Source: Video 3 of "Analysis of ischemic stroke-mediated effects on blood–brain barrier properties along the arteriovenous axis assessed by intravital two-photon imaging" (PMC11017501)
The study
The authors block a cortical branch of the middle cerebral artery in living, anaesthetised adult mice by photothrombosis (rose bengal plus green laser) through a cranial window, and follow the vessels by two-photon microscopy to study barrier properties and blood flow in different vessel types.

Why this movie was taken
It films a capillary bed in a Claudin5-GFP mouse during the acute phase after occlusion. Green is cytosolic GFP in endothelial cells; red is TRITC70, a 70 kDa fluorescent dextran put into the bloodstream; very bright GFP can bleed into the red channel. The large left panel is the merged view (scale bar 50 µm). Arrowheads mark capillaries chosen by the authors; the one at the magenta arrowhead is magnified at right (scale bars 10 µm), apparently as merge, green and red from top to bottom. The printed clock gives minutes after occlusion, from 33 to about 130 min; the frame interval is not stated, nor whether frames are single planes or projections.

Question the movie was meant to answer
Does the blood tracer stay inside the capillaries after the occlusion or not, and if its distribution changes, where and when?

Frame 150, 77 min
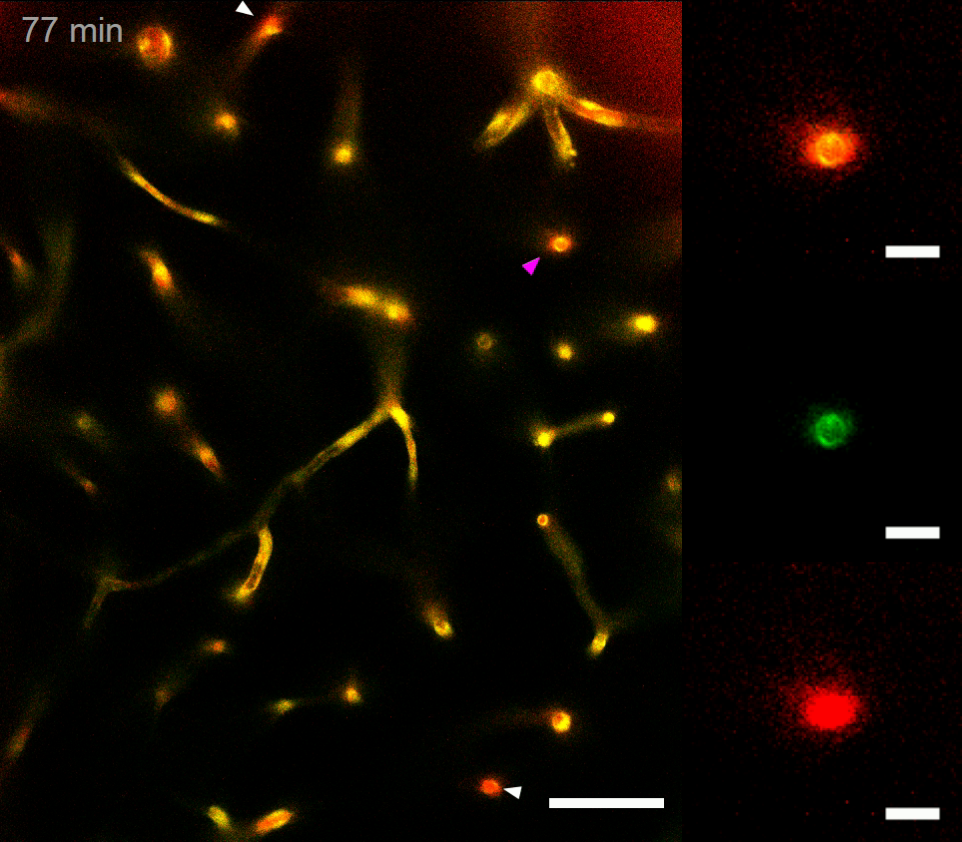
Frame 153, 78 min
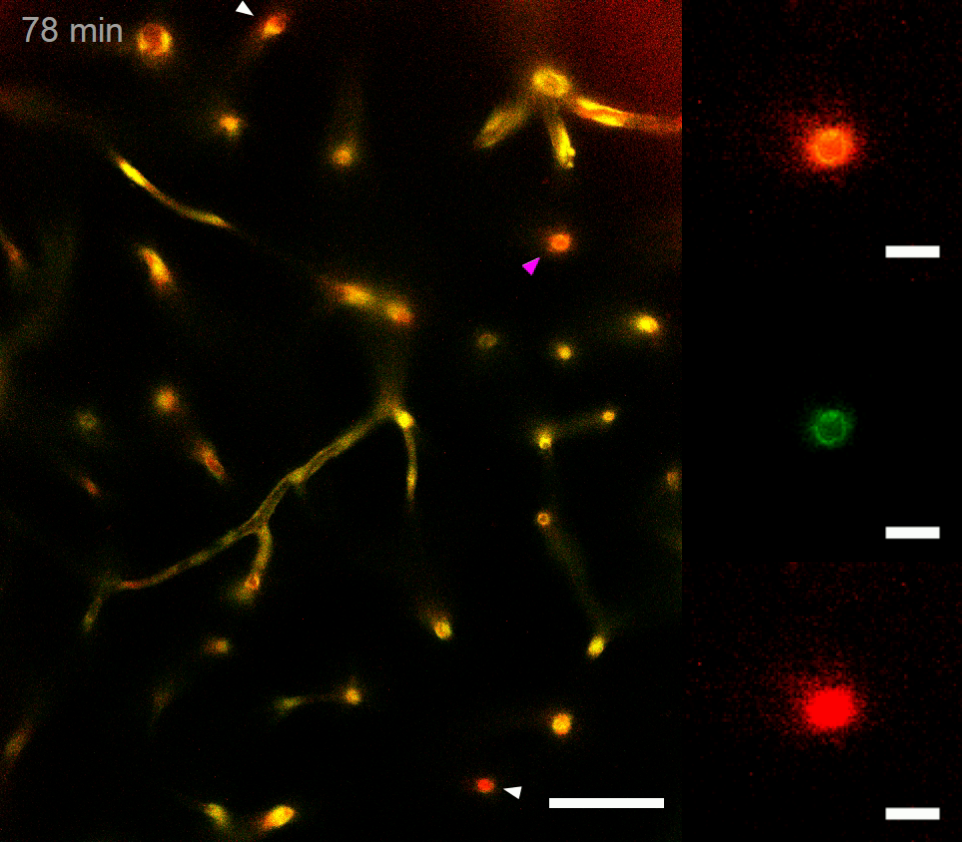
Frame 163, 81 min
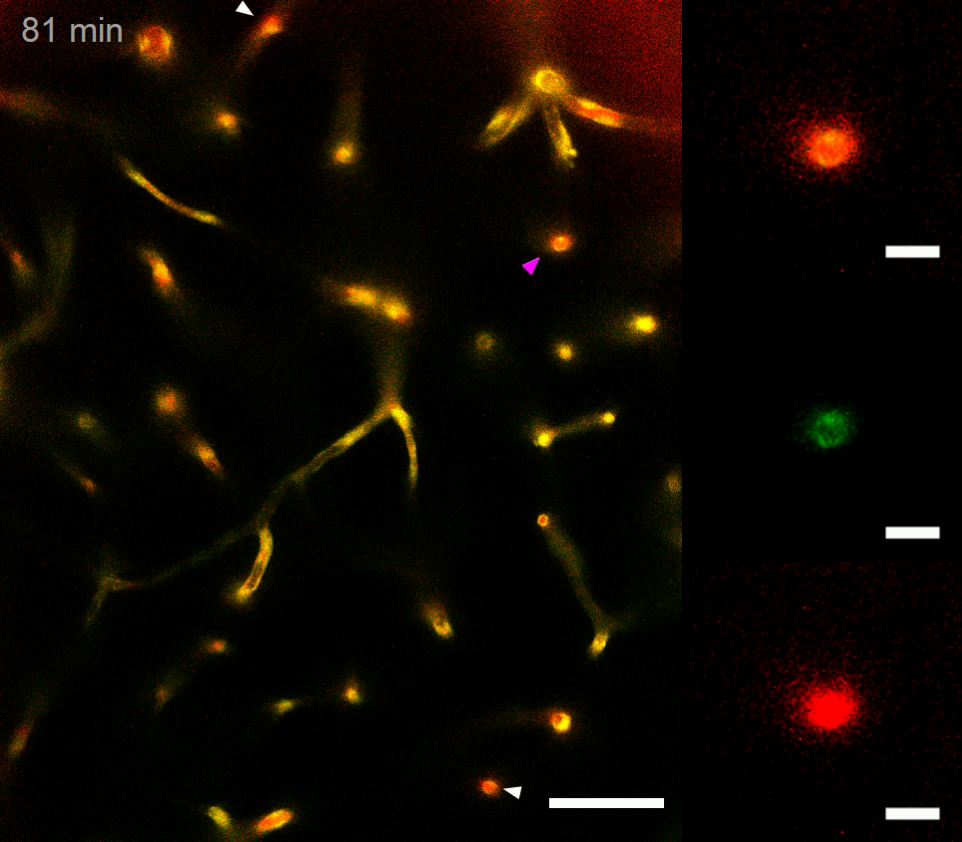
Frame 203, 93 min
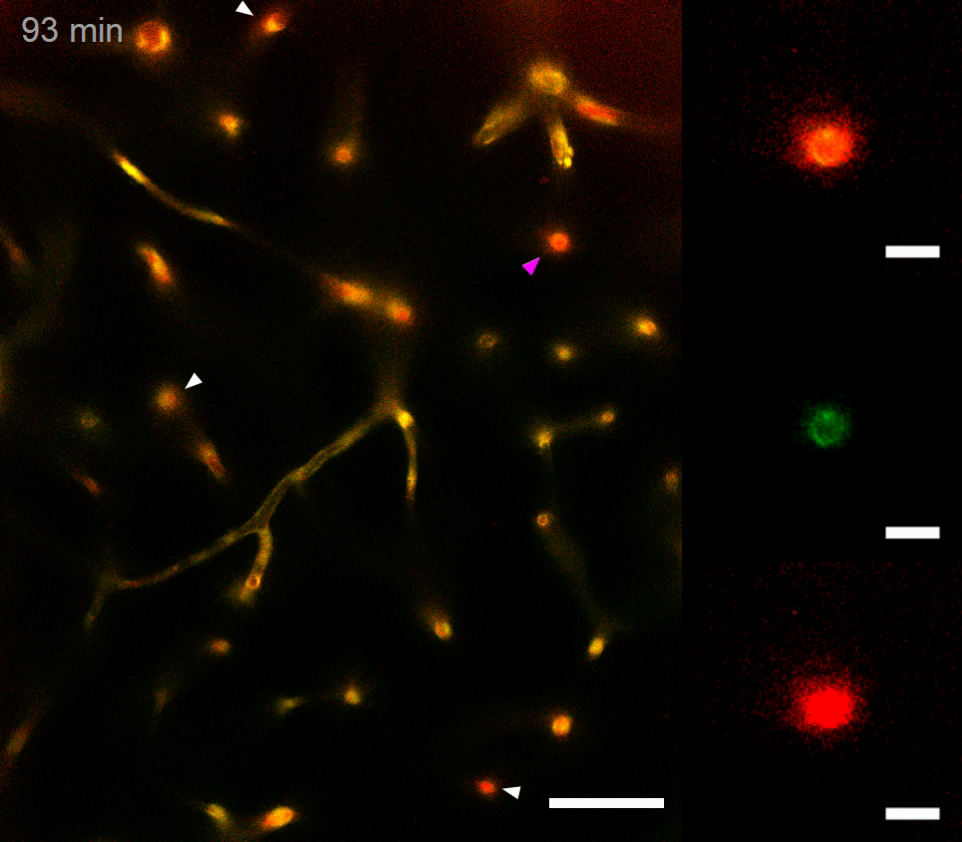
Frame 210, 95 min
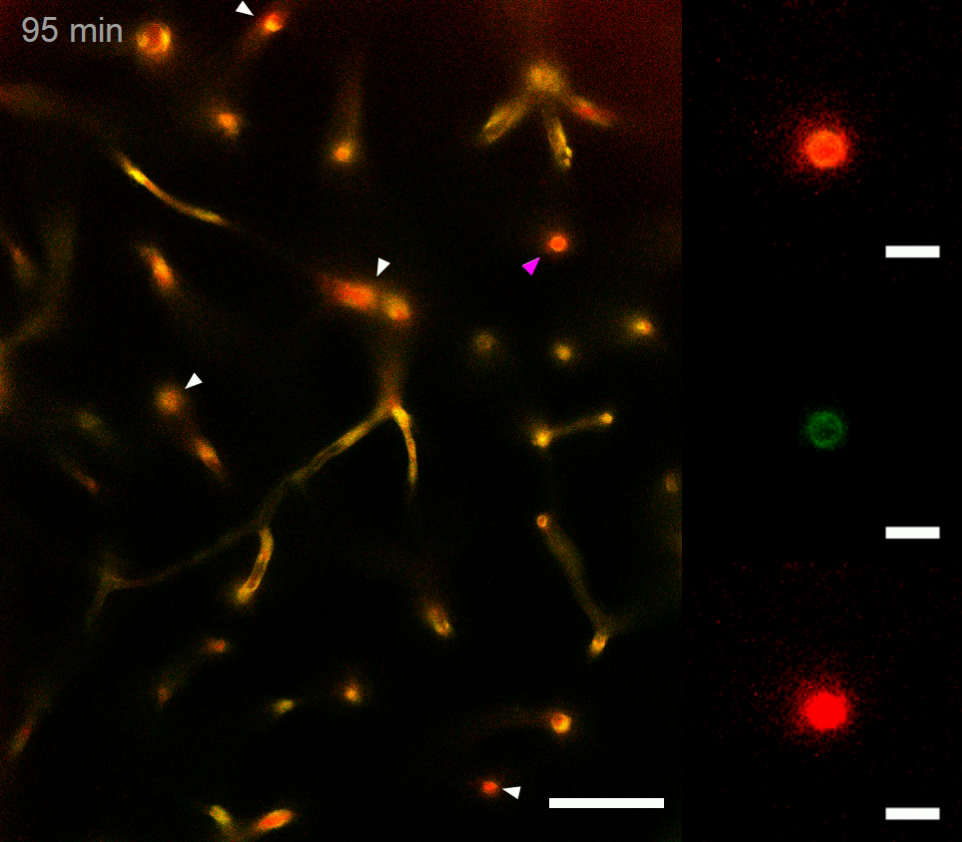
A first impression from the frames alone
Rounded GFP-filled endothelial bodies appear, persist for about 50 min, then are no longer separate. Seen: the branch end is smooth at 33-66 min. One round GFP-rich body projects by about 68-74 min, a smaller one appears below it by 77 min, and two lie side by side around 93 min. One bright body remains at 123 min and neither is distinct by 126-129 min. They are brighter than the wall while GFP elsewhere falls, and they survive several depth shifts. Known: ATP-starved or stressed cells can bleb. Inference: endothelial blebs that retract or shed, a rounding cell body, or a tiny side branch entering the sampled layer. GFP-filled bodies on a wall without a matching tracer plume would be an endothelial injury sign separate from leak.

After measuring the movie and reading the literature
Two round bulges emerge on one ischaemic vessel
About one hour after a small stroke in one mouse, two round knobs about 3-4 micrometres wide, bright in the channel of the vessel-lining-cell label, became visible on one branch of one vessel and stayed visible for about 50 minutes with no obvious leak of blood tracer beside them.

The tests that would decide this case cannot be run here: there is no z-stack, membrane label, death dye, spectral check or sham movie. What follows concerns two bodies on one branch of one vessel in one mouse.

Brain endothelium swells within hours of losing its blood supply, but shape changes of single endothelial cells in the living brain are rarely filmed. In this movie two rounded bodies, bright in the endothelial GFP channel, become visible at the end of one small branch. They are real image structures, about 3-4 um across, fixed to the same wall after local registration, and visible through several changes of focus. Eight other vessel ends showed no similar pair, although three had ambiguous bumps or spots.

The first reader's timing needs correcting. Body 1 is already a spot on the wall at 59 min, in the first sharp plane after a large focus step. It then separates from the wall, but its edge moves only about 0.9 um outward. Body 2 is first discernible near 74-75 min. Both are still visible at about 122 min. They then merge into a bright strip while the branch end is cut in another plane, so retraction or shedding is not shown.

Focus drift is the main danger, and body 2's brightness follows it. One natural test exists. At frames 153-155 the field returns close to the plane of frame 134 (correlation 0.98-0.99). Body 2 is distinct there and absent at frame 134 (LoG 73 against 30). The same test barely supports body 1 (90 against 82), and the local branch match is only 0.95, so a small depth error remains possible.

The bodies do not look like tracer pockets. Their red is below that predicted from the wall, while the tracer-rich neighbouring branch is well above it. No clear halo develops, although red beside them ends 1-2 levels above a far region. Endothelial blebs or a rounding cell are therefore the best reading, at about even odds; focus drift and autofluorescent granules are not excluded. That ischaemia is the cause is untested.

The paper uses the movie only for leakage. Its Fig. 3 shows no such bodies that I could see; Fig. 4C at 70 min shows unremarked round green bodies beside a clotted artery, a lead only. The other two movies cannot test it. The nearest opened paper, PMC6369548, reports early endothelial edema in fixed tissue after stroke. Following discrete bodies live at one site would be the only new part.

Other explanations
1. Focus drift revealing a pre-existing fold, thick wall portion or neighbouring structure, about 30%. For: drift throughout, oblique branch end, body 1 appears as a punctum at the 90/91 plane change, body 2 brightness follows focus, final loss coincides with a new section. Against: matched-plane comparison for body 2.
2. Autofluorescent macrophage or microglial granules, about 15%. For: bright in both channels; such granules occur in mouse brain (search result, not opened). Against: greener than the wall relation, smooth and large, no approaching cell seen. Not excluded.
3. Tiny side branch or capillary section, about 4%. Against: no lumen and no tracer enrichment.
4. Tracer leak or blood-filled pocket, about 2%. Against: negative red residual, no clear halo.
5. Endothelial wrapping of a microclot, about 2% (described in PMC7671188); no clot seen here.

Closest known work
PMC6369548 (opened, passages) is the nearest opened: mouse MCAO, 30 min to 4 h; endothelial edema precedes barrier breakdown, and further swelling is proposed to disrupt the membrane. Same cell and time window; it describes edema in fixed tissue, so what would be left as new is discrete round bodies followed live at one site.
PMC11496675 (not opened, abstract opening): intravital imaging of large vesicle formation from endothelium in bone marrow. Same kind of process live; other organ, no ischaemia.
PMC7671188 (opened, passages): endothelial protrusions engulfing microspheres and clots, over hours; no clot seen here.
PMC5562711 (not opened): ROCK-1-linked non-apoptotic blebbing in diabetic retinal vessels.
PMC3582567 (opened by word search): embolic stroke ultrastructure; no match for bleb, protrusion or swelling words.

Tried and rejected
Duplicate frames: none; one large plane change at 90/91, smaller ones near 202 and 224. Tracer pockets: not supported by red residuals. Pure lateral motion: not supported after registration with the tip masked. Growth of body 2 judged from brightness: rejected, it follows focus. Whole-field search for gained compact spots: dominated by drift of vessel sections, so not usable as a count. Eight other vessel ends by eye: no matching pair; ambiguous bumps at (562,725) and (545,440) and a spot inside the ring at (155,45).

